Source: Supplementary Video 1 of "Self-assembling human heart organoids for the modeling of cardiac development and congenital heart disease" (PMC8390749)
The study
The authors grow organoids from human pluripotent stem cells. Cells are aggregated in ultra-low attachment 96-well plates and exposed in sequence to a Wnt activator (CHIR99021), a Wnt inhibitor (Wnt-C59) and CHIR99021 again, with the aim of modelling early human heart development. Several iPSC lines and one embryonic stem cell line are used.

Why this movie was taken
It is one of three movies (1 to 3) cited in the basic description of the organoids in culture. It appears to be transmitted-light (brightfield) imaging of one live organoid, the large dark body near the centre; there is no fluorescent marker and a single panel. The caption gives no details, so the organoid's age (the text mentions culture times from days to weeks), cell line, exact protocol variant and frame interval are not known. No clock is printed. The white bar at lower right is a scale bar whose length is not stated.

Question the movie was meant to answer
Does the organoid show any spontaneous movement, and if so, where and with what timing?

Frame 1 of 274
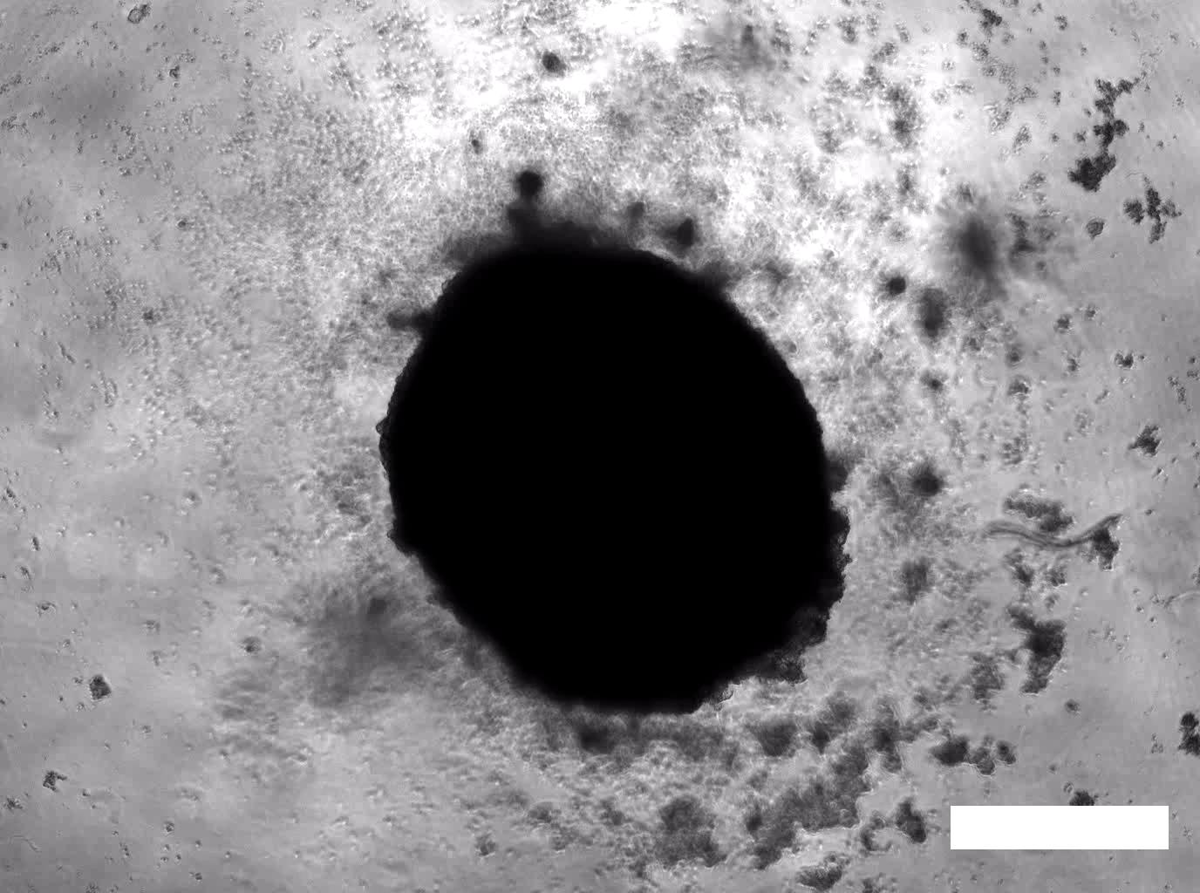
The organoid is a packed ball of human cells pushed toward a heart fate: the first Wnt activation drives pluripotent cells into mesoderm, Wnt inhibition then steers them to cardiac progenitors, and in this protocol the second activation is meant to promote epicardial and other non-muscle lineages around the cardiomyocytes. Immature human cardiomyocytes typically beat without nerves. Their membranes depolarise spontaneously, calcium enters and triggers further release from internal stores, myosin pulls on actin in the sarcomeres, and gap junctions pass the excitation on so that neighbours shorten together. The movie asks whether this organoid does so, whether all of it or only one region moves, and whether the timing is regular.

Here the tissue is a single, cohesive, slightly elongated body, thick and dense enough to block the transmitted light, so chambers or muscle layers inside cannot be judged and any contraction must be read from its edge. Most of that edge is smooth, as expected of tightly adherent cells under surface tension, but one lower flank is ragged, with loosely attached clumps. The scattered cells and aggregates around it are probably shed or dead material, and could serve as passive markers if the tissue tugs on them. One still frame cannot show whether it is contracted, relaxed or quiescent.

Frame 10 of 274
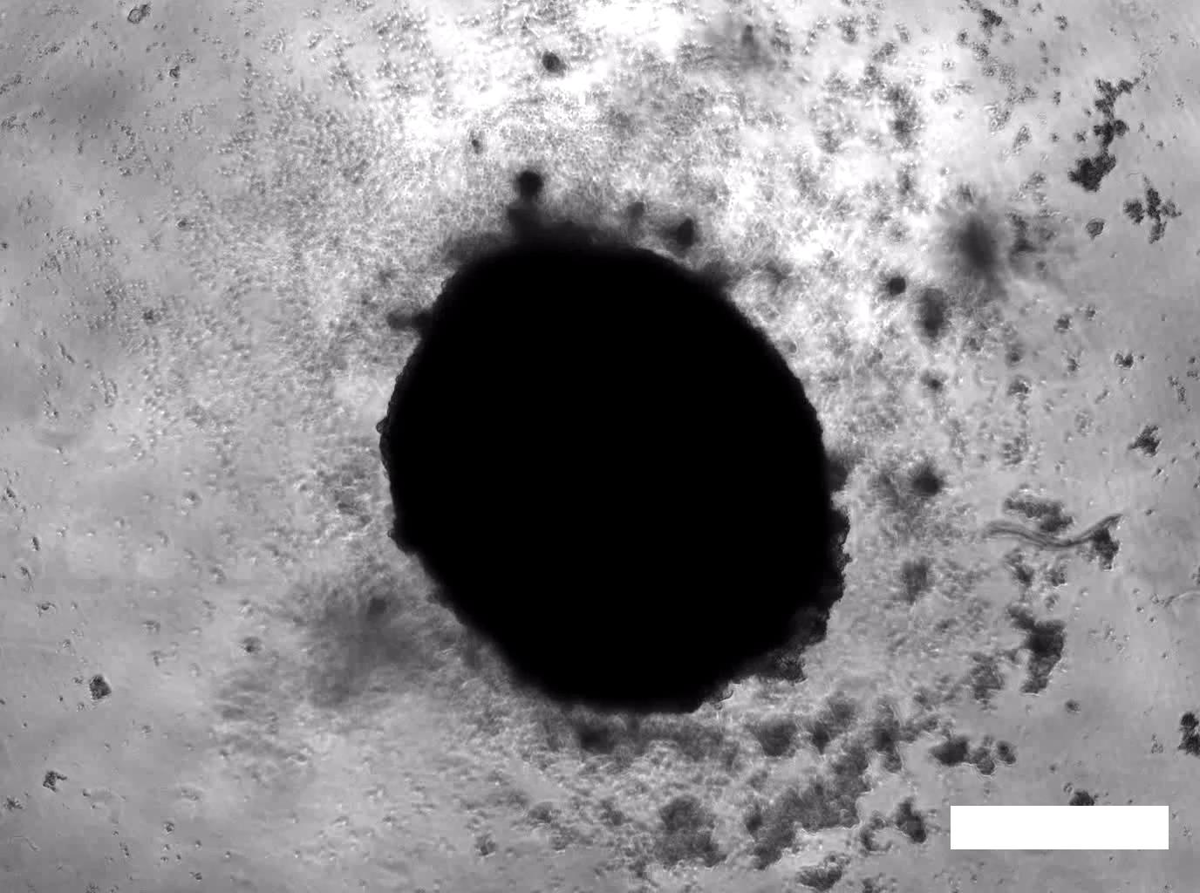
The organoid shows no clear contraction over these ten frames. Its outline keeps the same shape: the smooth flanks, the small bump on one side and the ragged lower flank neither pull inward nor bulge beyond the slight variation between neighbouring frames. The clumps attached to its margin and the loose material nearby also stay in place, so the tissue is not visibly tugging on its surroundings or drifting.

This fits cardiomyocytes resting between beats, when calcium has been pumped back into stores or out of the cell and the sarcomeres are relaxed while pacemaker-like cells slowly depolarise. It fits equally well with tissue that does not beat, or with contraction too weak or too deep to move the opaque edge. Because the frame interval is unknown, the pause cannot be turned into a beat rate, but this outline gives a quiet baseline against which to judge any later shortening.

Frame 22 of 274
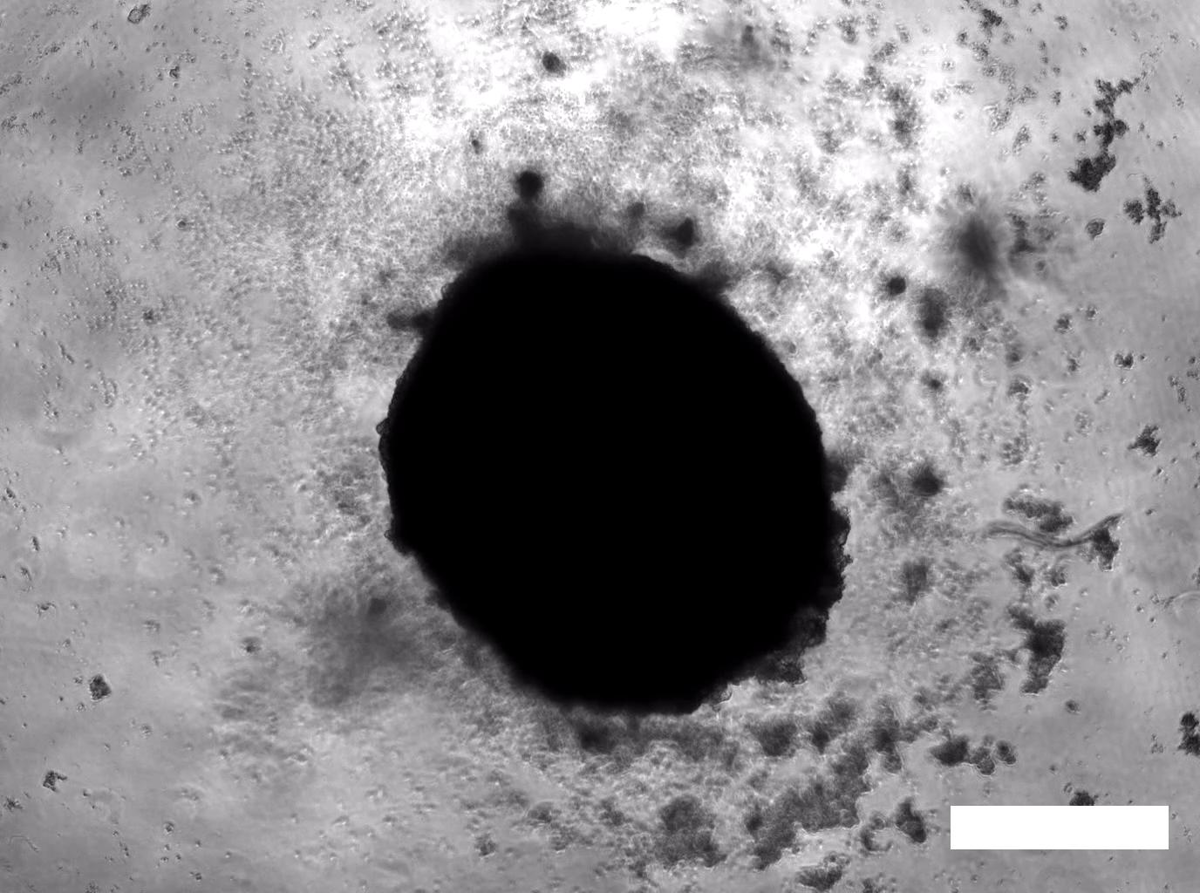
The organoid contracts, and the movement travels round its margin. The lower pole beside the ragged flank draws in slightly at frames 17 to 18. The side flank just above the ragged flank pulls in next, from frame 19. The upper shoulder and upper margin follow from frame 20 and are near their deepest at frame 22, opening a thin bright gap, by which time the side flank has largely returned. The retreat is only about 1.5% of the organoid's width. The opposite flank and the side bump are pushed outward by less than half as much, and the attached ragged clumps also shift outward. The loose material stays put, so this is not a stage shift.

A sudden inward pull after a pause fits the start of a beat: calcium rises in coupled cardiomyocytes and their sarcomeres shorten. The order suggests that shortening begins near the ragged end and spreads. The opposite flank's outward movement means that the body is also displaced or squeezed, so some rocking probably contributes. Relaxation and repetition are still needed to call this rhythmic beating.

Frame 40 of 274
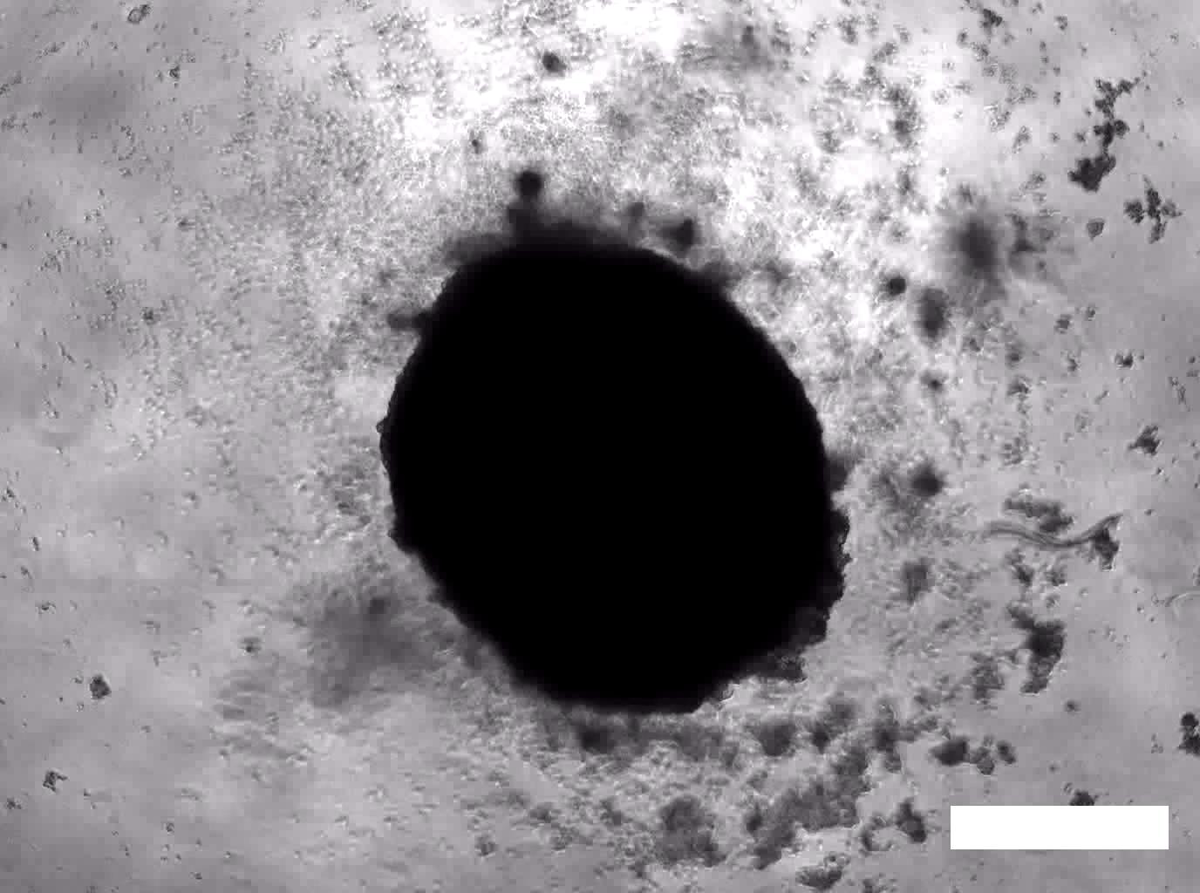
The organoid relaxes. Its upper margin is still fully drawn in at frame 23, has moved more than halfway back by frame 24 and has recovered most of the distance by about frame 26, so the gap beside the shoulder nearly closes. The opposite flank, which had been pushed outward, settles back over the same frames. Only a very small remainder is left by about frame 30, and the whole margin then rests to frame 40 with no second pull.

A brief retreat and return supports one contraction-relaxation cycle and argues against a lasting tilt or drift. In cardiomyocytes, relaxation follows when SERCA pumps calcium back into the sarcoplasmic reticulum and the sodium-calcium exchanger expels it from the cell. Myosin then releases actin, and the elastic tissue around the muscle probably helps restore the shape. The return takes somewhat longer than the pull, as expected if calcium removal lags its release, though each phase spans only a few frames. The quiet stretch afterwards resembles the earlier pause; only another beat can show a rhythm.

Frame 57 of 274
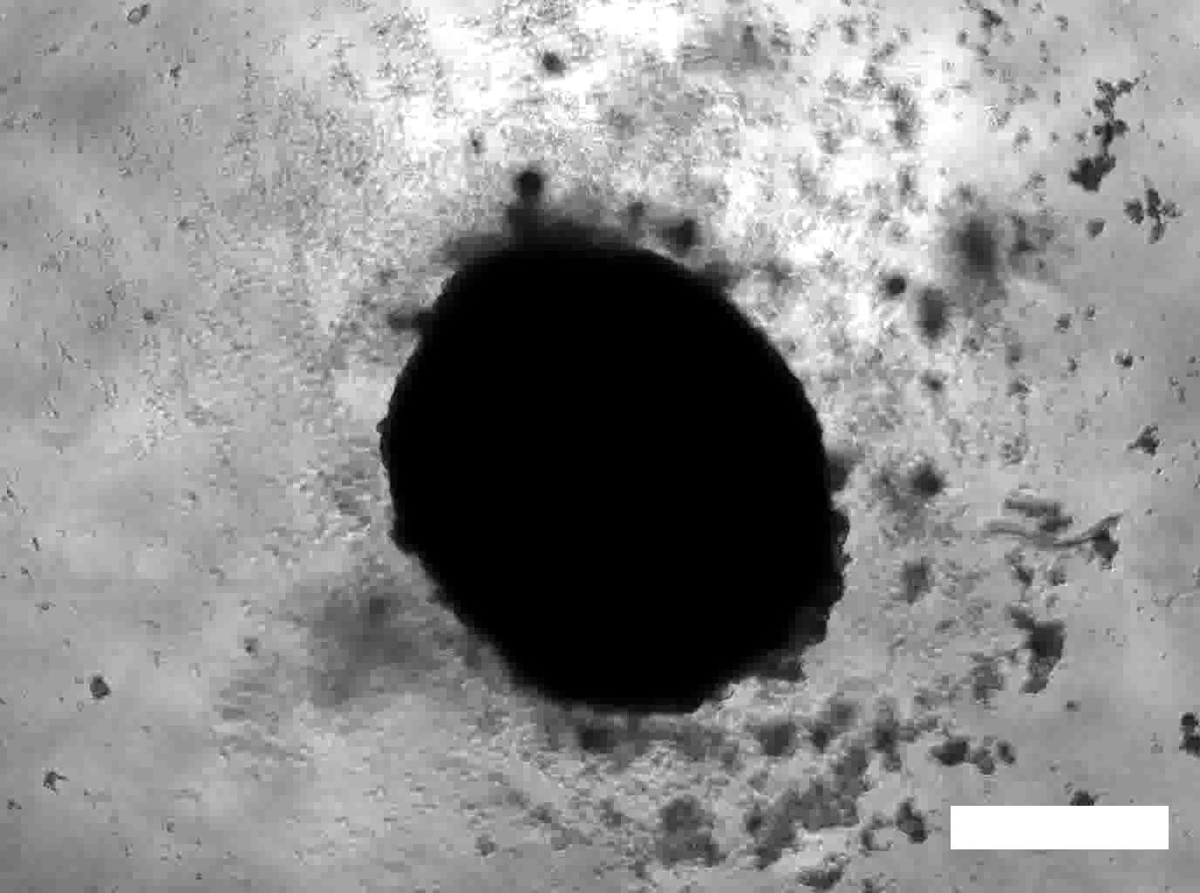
The organoid contracts a second time and relaxes, repeating the first beat in depth and order. The lower pole beside the ragged flank dips inward at frames 42 to 43, the neighbouring side flank pulls in at 44 to 46, and the upper shoulder and margin follow, reaching their deepest at 47 to 48. The opposite flank and side bump move outward again, while the loose material stays still. The upper margin is back near rest by about frame 53 and remains there to frame 57. The picture tone shifts around frames 49 to 51, but the pull precedes it.

The same regions move in the same sequence, which favours repeated beating along a fixed path over a one-off twitch. The onsets are about 25 frames apart, giving one interval but not yet proof of regularity. Between beats, pacemaker-like cardiomyocytes probably depolarise slowly until they fire and excite coupled neighbours. The early movement near the ragged end would fit excitation starting on that side, though movement alone cannot locate it.

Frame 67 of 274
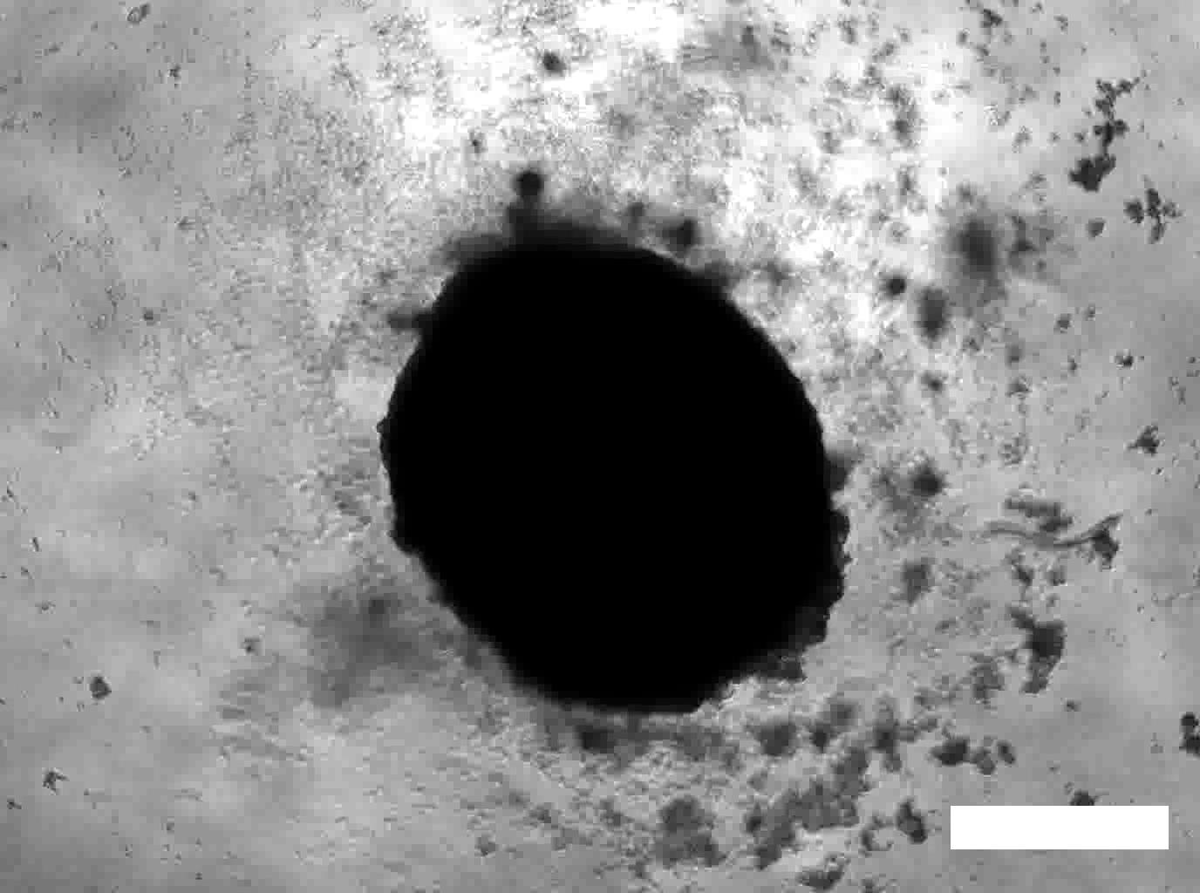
The organoid stays essentially at rest, in the pause after its second contraction. Its upper margin and shoulder, which moved in both earlier beats, hold their relaxed position through frame 64. Any inward shift there by frame 67 is no larger than the variation between neighbouring frames, so it cannot be called the start of a beat. The side bump, ragged flank and lower pole also keep their places.

The quiet margin shows that the second pull was followed by full relaxation rather than sustained shortening. During such a pause, cardiomyocytes have probably lowered their cytosolic calcium and recovered excitability, while pacemaker-like cells drift back toward threshold; none of this is visible in an unlabelled, opaque tissue. If the earlier spacing of roughly 25 frames holds, the next pull should begin near frames 68 to 71. Its arrival or absence there would be the first real test of regularity.

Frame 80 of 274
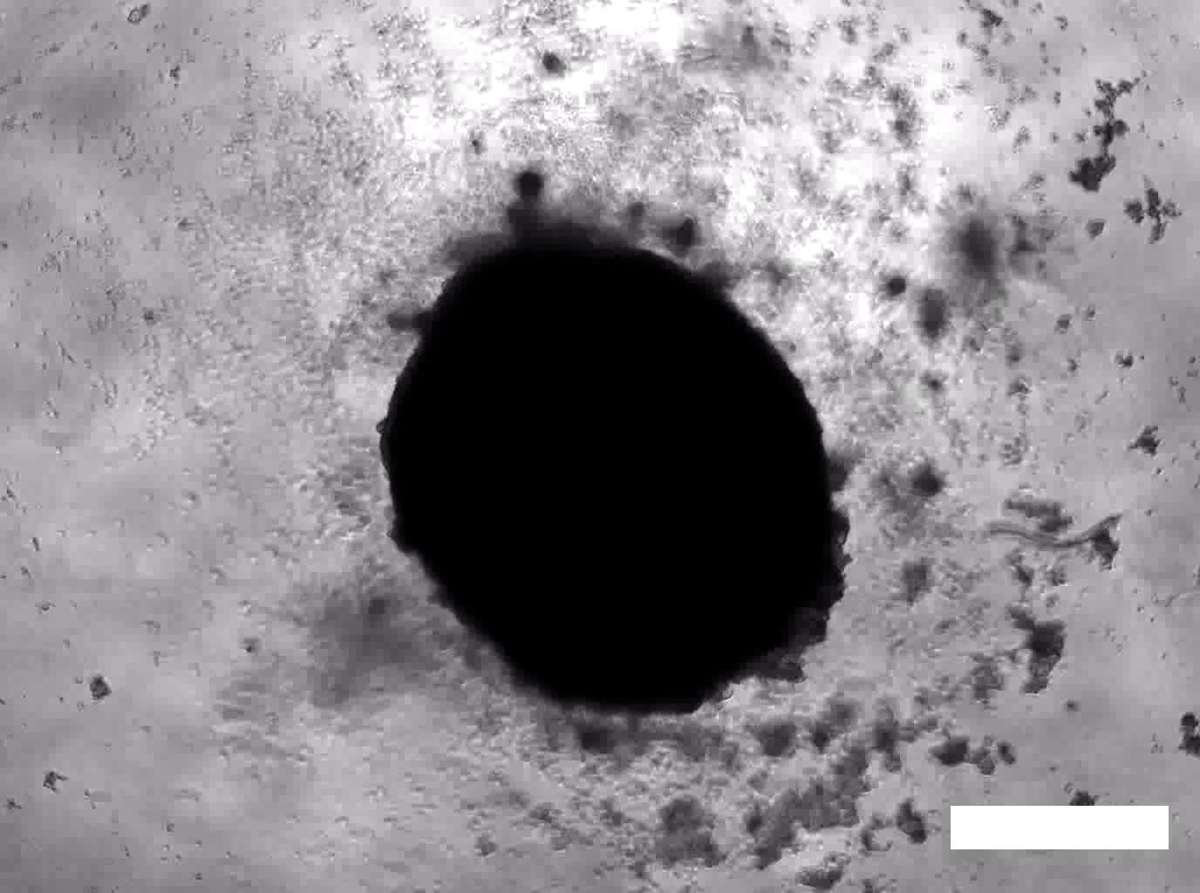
The organoid contracts a third time, as deeply as before and at the moment its earlier spacing predicted. The side flank above the ragged flank starts inward at frame 69 and is fully drawn in at 70. The upper shoulder and margin follow, clearly retracted by frame 71 and deepest at about 73. The opposite flank and side bump are pushed outward, while loose material stays in place. The upper margin eases back over frames 74 to 77 and is close to rest by frame 80.

The two intervals are both about 25 frames, which favours a rhythm over isolated twitches. Such spacing fits pacemaker-like cardiomyocytes, whose membrane currents and calcium cycling set how soon they reach threshold and excite coupled neighbours. The unchanged depth suggests that much the same muscle is recruited each time, with calcium stores refilled enough between beats. Depth at the edge is still not force: non-contractile tissue probably absorbs part of the pull, and shortening along the viewing axis would barely show.

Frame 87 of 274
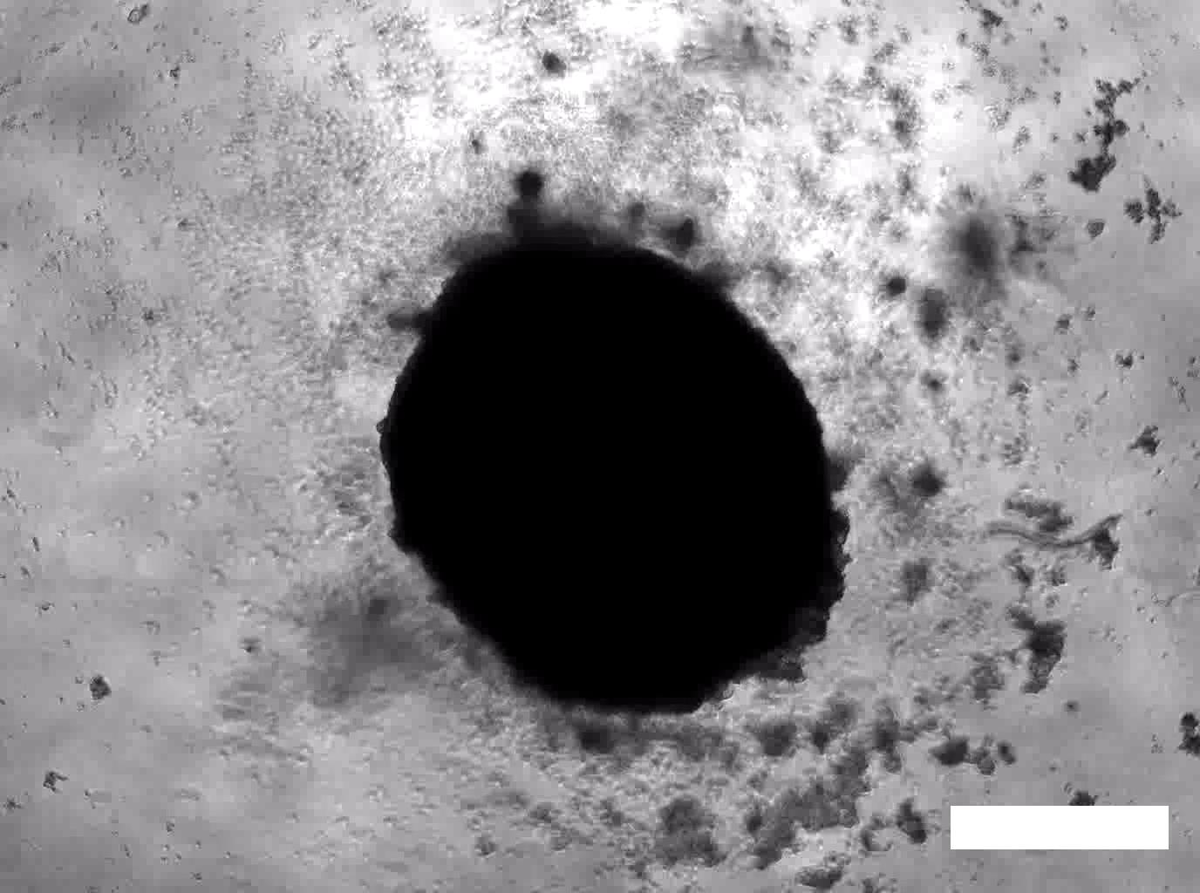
The organoid is quiet between beats. Its upper margin and shoulder keep the same position from frame 80 to frame 87, and the side flank, lower pole, side bump, ragged flank and attached clumps also show no shift beyond the variation between neighbouring frames. The edge is not still creeping outward, so the third contraction has been followed by full relaxation.

A still margin at this point is what a roughly 25-frame rhythm predicts, although tissue that had stopped beating would look the same. It also gives no sign of an extra, early contraction in this stretch. If pacemaker-like cardiomyocytes are setting the pace, they are probably depolarising toward threshold now, and the next inward pull of the upper margin should begin near frames 95 to 97. A pull there, in the same order round the margin, would add a third interval and strengthen the case for a rhythm.

